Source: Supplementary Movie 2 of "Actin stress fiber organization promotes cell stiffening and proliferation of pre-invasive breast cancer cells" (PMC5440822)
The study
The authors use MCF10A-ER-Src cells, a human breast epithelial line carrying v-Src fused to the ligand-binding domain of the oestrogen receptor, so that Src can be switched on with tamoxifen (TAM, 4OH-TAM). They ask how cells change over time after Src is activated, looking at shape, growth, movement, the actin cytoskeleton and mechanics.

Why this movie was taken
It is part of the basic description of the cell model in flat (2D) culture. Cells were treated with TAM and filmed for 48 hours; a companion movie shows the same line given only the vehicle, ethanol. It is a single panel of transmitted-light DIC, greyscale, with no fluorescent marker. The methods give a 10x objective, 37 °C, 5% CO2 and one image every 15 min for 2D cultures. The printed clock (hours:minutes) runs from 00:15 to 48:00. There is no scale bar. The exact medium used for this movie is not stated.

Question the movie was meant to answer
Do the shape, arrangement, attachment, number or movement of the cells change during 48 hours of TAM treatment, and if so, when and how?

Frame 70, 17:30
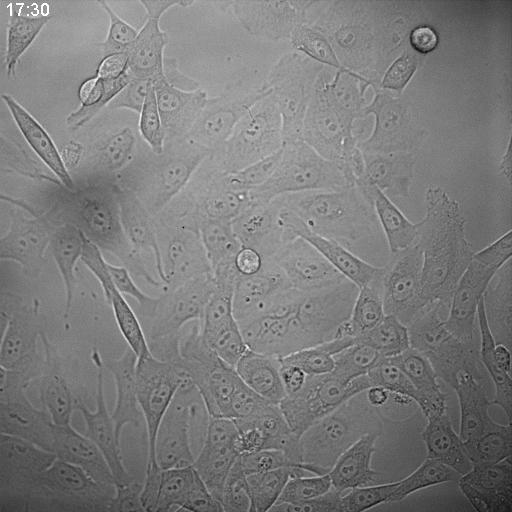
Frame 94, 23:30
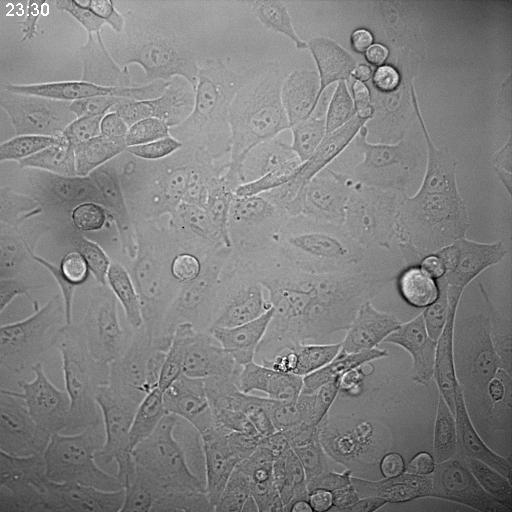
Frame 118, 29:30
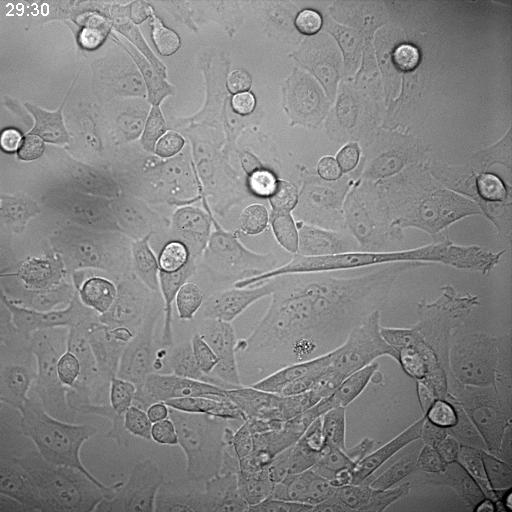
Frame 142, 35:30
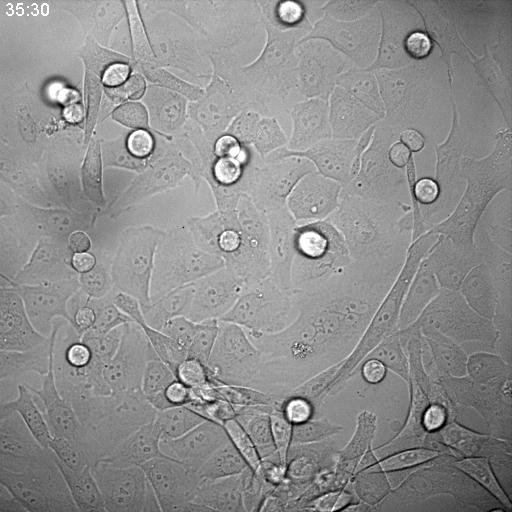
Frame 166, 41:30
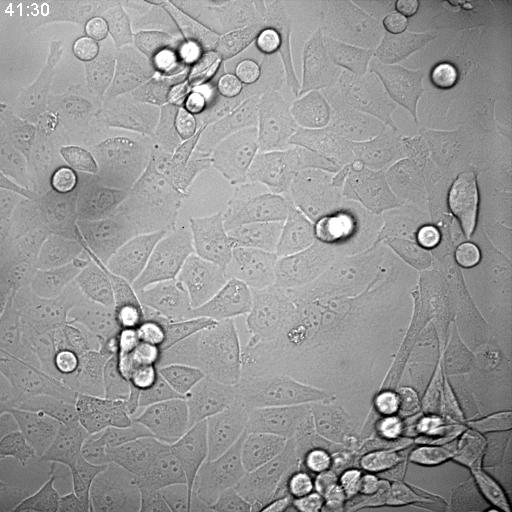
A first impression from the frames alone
The response looks two-step: polarised spindles first, lasting rounding and clustering afterwards. Seen: slender tailed spindles are prominent about 15:15-29:30. Long-lived spheres are rare before 24:00, common by 30:00 and dominate the raised layer after 36:00, when spindles away from the lower-right corner become fewer. Some individuals go spindle to oval to sphere (left-hand cell, by 37:30). Established: a polarised spindle needs working adhesions at its front and traction, whereas a sphere has lost most spreading. Inference: a single steady weakening of adhesion need not produce this order. An early phase of faster adhesion turnover or higher traction followed by net adhesion loss would, as would crowding acting on cells already made motile.

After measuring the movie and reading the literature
Src cells stretch first, then round up
In one film of Src-activated breast cells, slender cells became common by about 15 hours and long-lasting round cells only after about 27 hours, but the slender ones mostly stayed, and of the few round cells that could be followed 5 of 13 came from cell divisions and 3 of 10 stretched out again.

Two limits come first. There is one TAM field and one ethanol field, and the fate of randomly chosen spheres could not be scored because no more pictures could be shown. Cause and mechanism are untested in this film.

Within those limits, slender tailed cells do appear before lasting round cells. On shuffled tiles with time hidden, spindles rose from 3 at 9 h to 15 at 15 h, against 2 in ethanol at 15 h. Spheres lasting at least 3 h averaged 1-2 per frame at 18-27 h, 6-12 at 27-36 h and about 30 at 39-45 h. Rounding became more frequent and longer: of tracks starting before 24 h, 3-7% were still round at 3 h, against 41% of those starting after 36 h. In ethanol, which also became confluent, 0 of 61 round tracks reached 3 h at the main threshold and one did at a lower one.

The stronger reading, that a spindle phase gives way to a sphere phase, fits less well. Spindles stay on a plateau (15, 14, 15, 13, 12) until 39 h and fall only to 9 at 45 h. An edge-based spindle measure did not separate TAM from ethanol in trend and was rejected. Of 13 readable spheres, 7 passed through an oval or spindle, including the reader's left-hand cell; 5 followed a division with at least one daughter staying round for hours; 1 came from a flat cell. These were hand-chosen from 68 tracks. Of 10 early spheres followed, 3 stretched out again; one was round for over an hour, a spindle for half an hour, then round for about ten hours.

Two thresholds on one rising Src signal would also put spindles first, so the order does not by itself need two mechanisms. The paper gives outside support for two phases: Src activity climbs stepwise; F-actin, myosin phosphorylation and adhesion size are up at 12 h, and cells are softer by 36 h. That is close to the authors' own model. Elongated cells in PBabe controls warn that spindle shape alone is not specific to Src.

Fig. 1c already prints this field at four times, and the text says 'progressive cell detachment'. The nearest paper opened, PMC6224566, already shows Src cells rounding with or without division and sometimes returning. What is left as new is small: persisting spindles, re-elongating spheres and lengthening round time in a uniform Src culture. I judge it a new case of a known kind.

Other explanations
1. Strict programme, flat to spindle to lasting sphere, driven by an early adhesion-turnover or traction phase then net adhesion loss (the first reader). FOR: onset order; 7 of 13 traced spheres; the paper's 12 h and 36 h mechanics agree in direction. AGAINST: spindle plateau; 5 of 13 by division, 1 of 13 from flat; 3 of 10 re-elongate. About 0.2 in strict form.
2. One graded weakening of adhesion with two thresholds. FOR: stepwise Src rise; it also predicts spindles first, so the order does not exclude it, contrary to the reader. AGAINST: larger adhesions and stiffening at 12 h. About 0.3, overlapping the best explanation.
3. Crowding alone. FOR: spheres rise as the field fills. AGAINST: the EtOH field also becomes confluent, yet 0 of 61 round tracks reach 3 h at the main threshold and one does at the lower one. About 0.1 as sole cause.
4. More mitoses or mitotic arrest. FOR: more S phase in TAM at 12-36 h without EGF; 5 of 13 traced spheres follow a division. AGAINST: those pairs persist after cleavage; 8 of 13 show no division at rounding; S phase unchanged with EGF. About 0.1.
5. Death: debris exists (3 of 71 long tracks), but some spheres re-elongate. About 0.05.
6. Imaging or tracking artefact: about 0.03 for the spheres; higher for the exact survival values, since clusters break and swap tracks.

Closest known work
PMC6224566 (opened, nearest): v-Src cells in zebrafish, and Src MDCK cells mixed among normal cells, round and extrude during or instead of mitosis, with a division-free minority (30% of Src MDCK cells stayed in G1), and some round up then return to the layer. Same: division-linked and division-free rounding, and reversibility. Left as new here: a uniform Src culture, a preceding spindle population that persists, re-elongation of raised spheres, and lengthening round time.
PMC5440822 (source, opened): same film and an early-stiff, late-soft scheme; shapes not counted or traced in what was read.
PMC7614879 (opened at passages): ER-Ras MCF10A with 4-OHT: asymmetric daughter respreading, out-of-plane division and multilayering; different oncogene and faster respreading overall.
PMC5989152 (opened at passages): MCF10A Src-ER lose contact inhibition, move more and have heterogeneous shapes by 48-72 h; no ordering in those passages.
PMC4423130, PMC8521318 (abstracts only): interchangeable amoeboid and mesenchymal modes in melanoma; a SRC/Rho-driven switch in breast cancer cells.

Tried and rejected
First tracking run returned no output; rerun in parts. Straight-bright-edge proxy for spindles rejected: late trend in TAM is flat or falling depending on normalisation, it marks flat-cell borders, and EtOH also rises and falls; it therefore gives no support to a TAM-specific spindle peak. Origin tracing in clusters was unreadable; tracks 3, 12 and 13 look like debris. Track 7 and track 16 are one cell, so sphere figures are counts per frame or track starts, not individuals. Track 15 daughters respread and were dropped from the division class; track 41 is ambiguous. My earlier wordings 'largely' and 'many' for division-born spheres were withdrawn: only 5 of 13 hand-chosen cases. The random-sample montage was computed but could not be viewed.

